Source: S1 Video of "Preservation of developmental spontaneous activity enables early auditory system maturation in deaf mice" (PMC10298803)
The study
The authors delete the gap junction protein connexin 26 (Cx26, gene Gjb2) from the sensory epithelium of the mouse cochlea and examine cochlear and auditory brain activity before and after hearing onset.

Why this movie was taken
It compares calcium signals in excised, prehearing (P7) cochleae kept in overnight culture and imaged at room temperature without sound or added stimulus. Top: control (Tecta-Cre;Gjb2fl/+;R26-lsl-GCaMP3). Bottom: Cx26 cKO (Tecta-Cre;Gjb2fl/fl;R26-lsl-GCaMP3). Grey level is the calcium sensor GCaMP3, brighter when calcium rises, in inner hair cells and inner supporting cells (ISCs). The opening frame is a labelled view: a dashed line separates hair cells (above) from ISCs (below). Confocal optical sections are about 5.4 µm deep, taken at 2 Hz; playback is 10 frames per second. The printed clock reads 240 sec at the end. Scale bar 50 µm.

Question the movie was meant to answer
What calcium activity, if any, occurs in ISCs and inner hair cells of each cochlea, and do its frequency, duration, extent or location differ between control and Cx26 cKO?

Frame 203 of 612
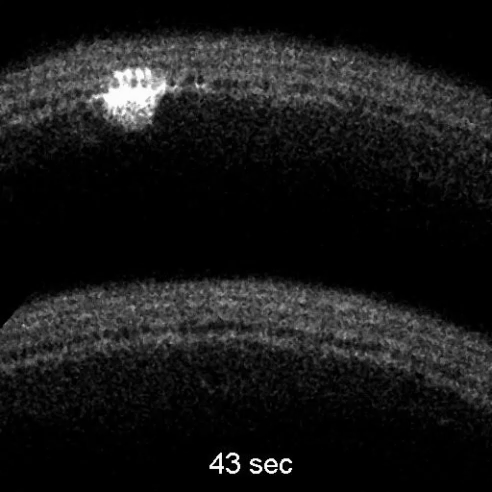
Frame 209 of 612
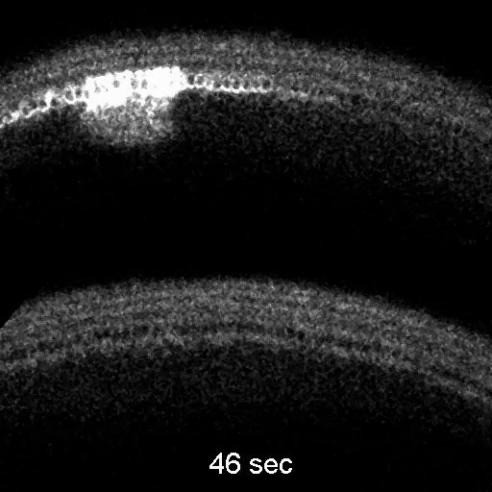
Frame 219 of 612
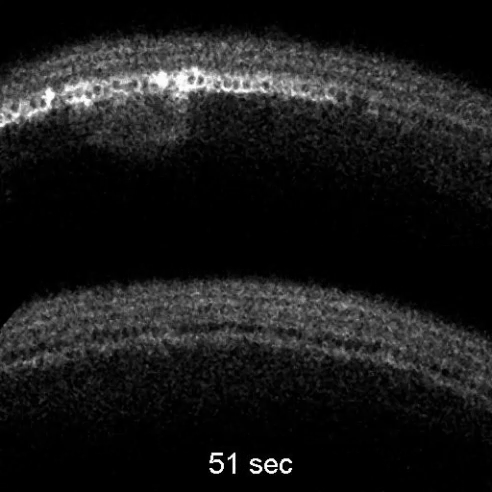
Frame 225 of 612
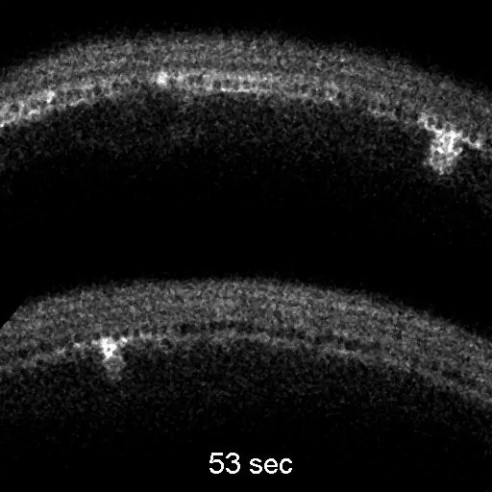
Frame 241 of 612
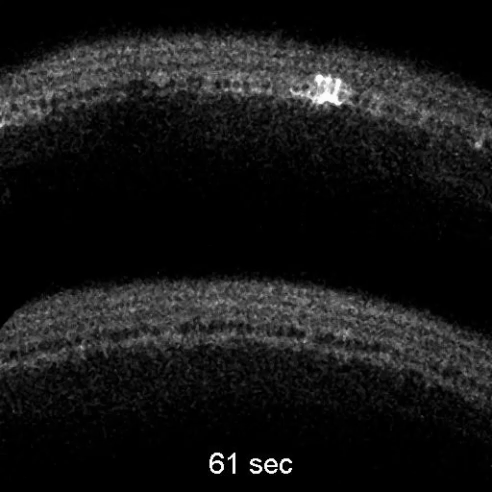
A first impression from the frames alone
A thin border signal runs along the row several times faster than the ISC wave, mostly around IHCs whose capping cytoplasm stays dark. Seen: at 43 s a short scalloped line leaves the event. By 46 s it reaches far along the row, ringing dark nuclei, with almost no deep ISC signal below it. The notes estimate about 40 µm/s for the line and about 6 µm/s for the ISC patch edge. The line also outlasts the patch core. The Cx26 cKO shows a similar long line at 176 s. Established: reported fast longitudinal spread in living mice was assigned to IHCs. Inference: supporting cells around IHCs may form a separate fast lane, through high ATP sensitivity, potassium, or coupling that does not need Cx26. It could warn or prime distant IHCs without making them fire.

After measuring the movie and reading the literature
Thin calcium line beside inner hair cells
In young mouse cochleae, about four in ten supporting-cell calcium bursts also light a longer, thinner strip at the foot of the inner hair cells, including 8 of 18 bursts in the one cochlea shown without connexin 26, but a fast travelling front is clear in only a few.

Before hearing begins, supporting cells release ATP, their calcium rises, and nearby inner hair cells (IHCs) are excited. The first reader saw the largest control event send a thin line along the hair cell row, ahead of the supporting-cell patch.

Start with what limits the claim. The sensor is in both cell types, sampling is about 1 s, and there is one cochlea per genotype. Tests that would name the carrier, cell-restricted sensors, faster imaging and drugs, cannot be run here. Only 4 of 12 fittable events show a resolved outward front; 6 include zero and 2 run backwards.

The line itself is real. In the chosen event the border band spans about 239 µm and the deep patch 114 µm. Line onset moves at about 40-50 µm/s against 7-12 µm/s for the patch edge, and lasts 9.6 s against 6.7 s. It outlines cells, is almost unsaturated, peaks after the core, and leaves tissue on both sides flat, so glare is very unlikely. It is weaker than half the core.

An overhanging border line is common: 9 of 24 control and 8 of 18 Cx26 cKO events without overlapping neighbours; 8 and 6 by own half-maximum. A time-shifted null gives zero.

Which cells? At line onset the IHC cap is nearly silent in 9 of 9 measurable cKO events but only 3 of 8 control events, while local hair-cell events in both cochleae fill the cap. Signal lies in crescents under nuclei and, in the cKO, in septa between them. This favours border or phalangeal cells, with IHC calcium added in many control events. Calcium entry restricted to the IHC base remains a serious rival. K+, ATP, coupling and priming are untested.

The source paper appears to plot this event in Fig 3g as IHC activity, and Fig 3l-m count wide IHC recruitment; the parts read give no speed or separate line. S4 shows Cx26 lost and Cx30 plaques nearly absent at P7 in the cKO; S5 shows smaller crenations.

The kind is known. "Ca2+ lightning" (2026) is a fast stripe in supporting cells near IHCs, said to need Cx26. A 2025 live-mouse study assigns fast spread to IHCs. What is left is narrow: in one Tecta-Cre cKO cochlea, a line in a similar place still outruns its patch in 8 of 18 events. Whether it is the same stripe, and whether supporting cells carry it, is open.

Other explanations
1. IHC basal calcium entry during modest depolarisation, with little at the apex (about 35%). For: live-mouse IHC spread was 61 against 22 µm/s for the wave, without phalangeal signal; 5 of 8 control events have cap signal; late rings. Against: cap nearly silent at onset in 9 of 9 cKO events while local hair-cell events fill it. Weak basal calcium could still look so.
2. Near-simultaneous rise with no travelling front (about 35% as a general account of the events; it concerns timing, so it can hold with either cell assignment). For: 6 of 12 slopes include zero and 2 are negative. One negative slope (frame 223) overlaps the fading large line. Against: the finding's own event (34 ms/µm [30-38]) and 3 of 5 cKO events (31-48 ms/µm).
3. Glare, scatter or saturation (<2%). Against: outlines cells, flat on both sides, peaks after the core.
4. ATP diffusion alone: not excluded; no drug data in this movie.

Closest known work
NEAREST: PMC13402436 (passages opened; July 2026), "Ca2+ lightning": a stripe parallel to IHCs, 70.6 µm/s, 175 µm long, weaker than and triggered by a hotspot wave, in ISCs near IHCs, rat and mouse P4-7. Same: place, speed class, trigger, lower amplitude. Differs: 25 µm wide and infrequent, at 35-37°C; here about 10 µm at the IHC bases, room temperature. It reports the spontaneous stripe rarely in Foxg1-Cre Cx26 cKO and concludes Cx26 is necessary. Left as new: an overhanging border line in 8 of 18 non-overlapping-event counts of one Tecta-Cre cKO cochlea; it may not be the same stripe.
PMC11695946 (opened): live mice, IHC spread 61 against 22 µm/s and 87 against 34 µm, no phalangeal signal. Same spread; opposite cell assignment.
PMC6262317 (opened): removing inner phalangeal cells lowers IHC synchrony.
PMC8871368 (opened): events spread along the tonotopic axis and affect phalangeal cells.
PMC13237392 (opened): review; mechanism of fast IHC spread unknown, K+ suggested.
PMC7015667 (opened): P2RY1 and K+ efflux mechanism.

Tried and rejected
Glare and saturation: rejected. One exceptional event: rejected for the overhang (9/24 and 8/18 non-overlapping), but not for the speed, which in the control is clear only in this event. "Dark cap" as a general rule: rejected for the control (3 of 8), kept for the cKO (9 of 9). Travelling front as a general rule: not supported (4 of 12 positive, 2 of 12 negative). Half-maximum widths weaken the contrast: medians 23.5 (ISC) against 29 µm (border) in control, 19 against 23 in cKO. Earlier counts of 12/24 and 10/18 include 3 and 2 events that overlap another. Genotype comparison of length: not claimed, one cochlea each. Cell assignment from shape: not decisive.

